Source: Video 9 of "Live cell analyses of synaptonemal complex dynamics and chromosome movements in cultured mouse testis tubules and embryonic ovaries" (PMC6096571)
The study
The authors made transgenic mice expressing mCherry-tagged SYCP3, a protein of the chromosome axes (the lateral elements of the synaptonemal complex, which holds paired homologous chromosomes together in meiosis). They film meiotic cells inside cultured pieces of seminiferous tubule or embryonic ovary to follow chromosome and nuclear movements.

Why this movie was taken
It is one of five movies each following a single bivalent (pair of homologous chromosomes) in a diplotene spermatocyte, the stage when paired axes separate. This is bivalent e. The mouse is Sycp3+/− and carries CSYCP (mCherry at the N-terminus of SYCP3), so untagged SYCP3 is also present. Grey/white signal is CSYCP. One panel, a single confocal plane, one frame every 30 s for 4 min 30 s (10 frames); the printed clock is h:min:s. The tubule was kept at 33 °C. Green arrowheads are the authors' marks for the position being followed. No scale bar in the frames shown.

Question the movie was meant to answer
Does the association between the two axes of this bivalent change over time, and if so where, in which direction and how steadily?

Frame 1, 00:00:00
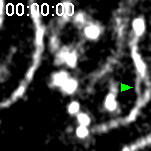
This is a diplotene spermatocyte, where homologous chromosomes that were zipped together along their length in pachytene are letting go. Each homolog is organised along a protein axis containing SYCP3. From other work, transverse filaments of SYCP1 and central element proteins hold the two axes about 100 nm apart during synapsis; their removal lets the axes part, while crossovers keep the homologs connected until anaphase I. CSYCP reports the axes, not the central region, so synapsis must be inferred: two closely paired axes merge into one bright line, and separated axes appear as two thinner ones.

The marked bivalent is already partly desynapsed. Beside the arrowhead its axes bow apart around a small dark gap, and they converge again on both sides, into a thick bright stretch above and a single line below. The gap is therefore an internal loop bounded by associated axes, though one plane cannot tell true association from axes crossing or overlapping in depth. Nor does it show whether a crossover holds either junction. The compact bright bodies, including the one at this bivalent's end, are probably SYCP3-rich chromosome ends or axes running through the plane.

The experiment asks whether these junctions stay put, unzip steadily, or open and re-close over minutes.

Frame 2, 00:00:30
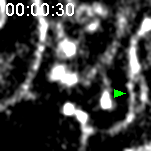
The two axes have come apart further, and mainly at one end of the loop. The gap is longer and somewhat wider than 30 s ago: the thin axis beside the arrowhead and its partner now run apart almost to the bend, where the bright stretch that closed the loop has shrunk to a short spot. The thick associated stretch above keeps about the same length, so the upper junction has largely held while the lower one retreated toward the bend. Local loss of the remaining central-region links would let the axes part this way, but these are not labelled. The axes' own flexing, or a tilt that turns the gap into the plane, could also reveal more of it, and the partner axis is faint where it nears the bend.

Motion is a real concern: the bivalent's upper end swung outward as its middle shifted the other way, and nearby axes and bright bodies also moved or changed shape. One interval cannot show whether this opening is lasting.

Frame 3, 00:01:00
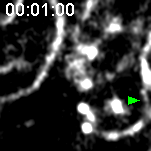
The nucleus's contents have moved largely together: the marked bivalent, the neighbouring axis and most bright bodies all shifted the same way in 30 s. In mouse spermatocytes, microtubule-driven telomere movement and nuclear rotation are strong up to pachytene but decline sharply in diplotene (PMC4263375). Tissue drift carrying this nucleus is therefore at least as likely as forces on its own chromosomes. The unequal shifts, larger for the neighbouring axis than for the marked bivalent, still suggest some rotation or deformation, equivalent to a turn of roughly 8° in the plane if the nucleus moved rigidly.

The shift puts most of the partner axis outside the view, so the loop's width cannot be judged. The axis beside the arrowhead is still thin, and the thick stretch above it still ends abruptly, so the upper junction shows no clear unzipping and the loop has probably not closed.

Beyond the bend, the axis is now brighter and more continuous toward the bright bodies. It has more likely swung into the plane than re-paired, because a neighbouring bright body simultaneously gave way to a diffuse mesh. That depth change also makes the earlier retreat of the lower junction less certain.

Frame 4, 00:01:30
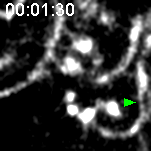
The internal loop is still there but looks shorter. Beside the arrowhead the thin axis and a faint partner, now partly back in view, run side by side around a narrow dark gap. They meet again farther from the bend than at 0:30, leaving a loop about two thirds as long and somewhat narrower. The lower junction therefore seems to have moved back toward the upper one, which has neither clearly unzipped nor closed over the loop. The partner grazes the edge of the view, and tilt could shorten the gap, so true re-association is unproven. The line beyond the bend dimmed, undoing its brightening of 30 s earlier, which supports a depth change rather than re-pairing there.

The surrounding axes are moving in three dimensions. A curved axis appeared on the inner side of the bivalent where there had been only a faint smear, most likely by coming into the plane, and the long neighbouring axis across the nucleus became patchier. The bright bodies near the bivalent's far end moved and rearranged more than the arrowhead region did, so whole-tissue drift alone cannot explain this. Nuclear rotation or deformation, or independent chromosome movement, probably contributes. Steady unzipping is not evident so far.

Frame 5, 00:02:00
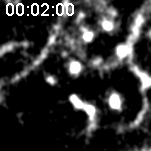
The bivalent has bent sharply as the surrounding chromosomes rearranged, so this interval says more about movement than about pairing. Its thick stretch, upright 30 s ago, now slants and continues as a thinner line into a bright body that touches the curved axis which appeared at 1:30. That body is probably the bivalent's own bright end, swung inward: its distance along the axis from the foot of the thick stretch is close to the bright end's at the start. Its meeting with the curved axis may be an approach or an overlap, since contact cannot be shown in one plane.

Below the thick stretch a single axis runs into the bend, with no resolvable loop. Re-pairing could explain this, but the line is not clearly thicker, and the thick stretch flares toward the edge of the view. The visible line lies closer to that edge than the two axes lay to each other earlier, so the partner may simply be outside the view. With no arrowhead here, even matching the followed position is uncertain.

Depth changes are strong: the line beyond the bend has nearly vanished. The separate bodies near the bivalent's far end now form a short rod with a fainter tail, supporting the idea that some are axes seen partly end-on. Such unequal shifts again argue against simple drift.

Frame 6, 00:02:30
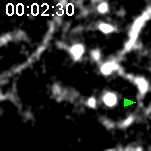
The followed axes look parted again, which weakens re-pairing as the reason no loop was visible 30 s ago. At the returned arrowhead, the axis below the thick stretch is thin and faint, with a small dark gap on its outer side and a faint strand beyond that may be the partner. The view's edge cuts off this strand, so the loop's width and closure cannot be measured.

The thick stretch has become a short, compact block, with a longer thin, beaded line above it. Local separation or tilt out of the plane could explain this. Tilt is at least as likely, because the line beyond the bend reappeared while the rod near the far end gave way to a small body and a diffuse mesh.

The bright body moved inward together with the rest of the bivalent's upper arm, and the beaded line runs unbroken into it, which strengthens the reading that it is the bivalent's own SYCP3-rich end. The curved neighbouring axis still meets it faintly. This may be clustered chromosome ends, but overlap is possible. Steady, one-way unzipping remains unsupported.

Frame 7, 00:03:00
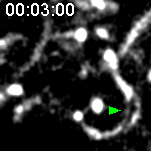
The internal loop persists, and now almost all of it lies in view, because the bivalent moved inward. A faint inner axis beside the arrowhead and a brighter outer partner run around a narrow dark gap, joining at the thick stretch above and converging again near the bend. This supports the earlier guess that the partner had been outside the view or plane, and argues against a lasting re-pairing at 2:00.

The thick stretch has lengthened again, replacing the short block and beaded line. Re-association is possible, but the line beyond the bend also became continuous out to the far bright body, so the bivalent has more likely flattened back into the plane.

The bright body at the upper end is clearly in line with this bivalent, as expected if it is the bivalent's own end. The curved neighbouring axis now stops just short of it, so their meeting over the previous minute was not a stable link in this plane. The neighbour moved much less than the bivalent, again implying more than drift.

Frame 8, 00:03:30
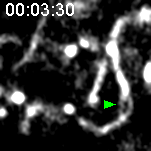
The internal loop has shortened, mainly from its lower end. Beside the arrowhead the two axes still part below the thick stretch and enclose a dark gap, but they now meet sooner, at a bright spot, and continue as one line into the bend. The thick stretch keeps a similar length, so the upper junction again appears to have held. The lower junction's retreat at 0:30 and apparent advance now fit axes that part and come together, rather than steady unzipping. Foreshortening or overlap by tilt could look the same, and CSYCP cannot show whether central-region links re-formed.

Reorientation is clearly occurring: the round body inside the bend has given way to a rod, probably an axis formerly seen end-on that has swung into the plane. The neighbouring axis again meets the bright body at the bivalent's upper end, so this contact or overlap is recurrent. Bodies across the nucleus shifted in different directions, which simple drift cannot explain.

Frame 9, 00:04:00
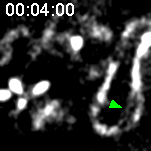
The loop has lengthened again, mostly at its lower end, so the closer meeting of the axes at 3:30 did not last. Beside the arrowhead a faint, broken inner axis and a brighter outer one run apart below the thick stretch and converge only near the bend. The spot that seemed to close the loop now probably lies on the outer axis alone. The thick stretch still ends abruptly above the gap, so the upper junction again appears to hold. Flexing axes with variable local association fit this better than steady unzipping, but the inner axis's faintness leaves tilt possible.

The bivalent's upper end swung well away from the neighbouring axis, which moved much less, so their contact or overlap was again temporary. Beyond the bend, the line now curls toward the rod inside it instead of the far bright bodies. The rod may therefore be this bivalent's own far arm, contrary to my earlier reading, though overlap could also align them.

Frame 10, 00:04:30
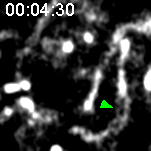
The two axes remain locally apart beside the arrowhead, around a narrow gap below the thick stretch. They lie closer together further down, where small dark spots still separate faint strands, so the lower junction is poorly defined rather than clearly re-closed.

The thick stretch still ends at the gap, but a dim segment now separates it from the bright upper body. This could be local loosening or tilt, and the beaded line at 2:30 was similarly reversible. The upper end has swung back beside the neighbouring axis, another temporary approach.

The line beyond the bend now turns outward and ends apart from the rod, while a faint beaded strand links the rod to the neighbouring axis; my suggestion at 4:00 that the rod was this bivalent's far arm is therefore weakened.

Over 4.5 minutes, the upper junction mostly held while the lower one varied back and forth. That fits flexible, fluctuating association better than steady unzipping, although three-dimensional movement could produce some of the variation.

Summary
In this diplotene spermatocyte, CSYCP marks the SYCP3-containing axes of paired homologs. From other work, loss of the central region lets the axes part while crossovers keep the homologs connected. The marked bivalent was already partly desynapsed at 0:00, with an internal loop between a thick, apparently associated stretch above and a convergence below. The loop lengthened at 0:30, but its partner axis was mostly out of view at 1:00. At 1:30 it looked shorter again, close to its starting length; it was unresolved at 2:00 and only partly visible at 2:30. Both axes were clear again at 3:00. The loop was shortest at 3:30 and longest at 4:00. At 4:30 the axes remained parted beside the arrowhead but lay closer, with a poorly defined lower junction. Meanwhile the bivalent bent, its own bright end repeatedly met and left a curved neighbouring axis, and bodies moved unequally. Drift alone cannot explain this; nuclear rotation or deformation, or chromosome movement, probably contributed, although microtubule-driven movement is reported to decline in diplotene (PMC4263375). Flexible axes with fluctuating association fit best, but tilt could mimic some changes.

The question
The movie answers this partly. The apparent association changes, mainly at the loop's lower end: parting at 0:30 (about 1.8 times the starting length), shortening at 1:30 (near the starting length), a closer meeting at 3:30 (about three quarters), parting at 4:00 (about twice or more) and loose, unclear association at 4:30. The direction therefore reverses more than once, with no steady unzipping. Where visible, the upper junction holds its place at the end of the thick stretch, its distance from the bright end varying by only about 15% either way. The best evidence is from 3:00 to 4:30, when both axes lie in view; 1:30 is weaker because the partner grazes the edge, and 1:00, 2:00 and 2:30 cannot be judged. A single plane cannot exclude tilt or overlap, and CSYCP cannot distinguish re-synapsis from axes merely lying close together.

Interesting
1. The thick stretch ends abruptly at the loop in most frames, suggesting a persistent boundary. Residual central region or a nearby crossover could hold it. In fixed mouse spermatocytes, central-region proteins persist at paired centromeres after the arms desynapse (PMC3386160), so the end attached to the bright body might be centromeric. I am moderately confident in the boundary but not in its cause. Live z-stacks with tagged SYCP1, then staining the same cell for MLH1 and centromeres, could test this, although MLH1 may already be lost by diplotene.

2. The inner axis is about half as bright as the outer one at 3:00 and remains dimmer to 4:30, yet the two were similar at 0:00 and 0:30. Such a quick change favours the inner axis tilting out of the plane over unequal SYCP3 loss from the homologs. Confidence in a real difference is low. Measuring CSYCP along both axes in 3D, alongside HORMAD1 or a cohesin, would separate these.

3. The bivalent's bright upper end repeatedly meets and leaves the curved neighbouring axis. This could be transient clustering of centromeric ends, or overlap. Confidence is low to moderate. Live centromere or telomere labels in fast z-stacks would test contact; cytoskeletal inhibitors would test whether the approaches are driven.

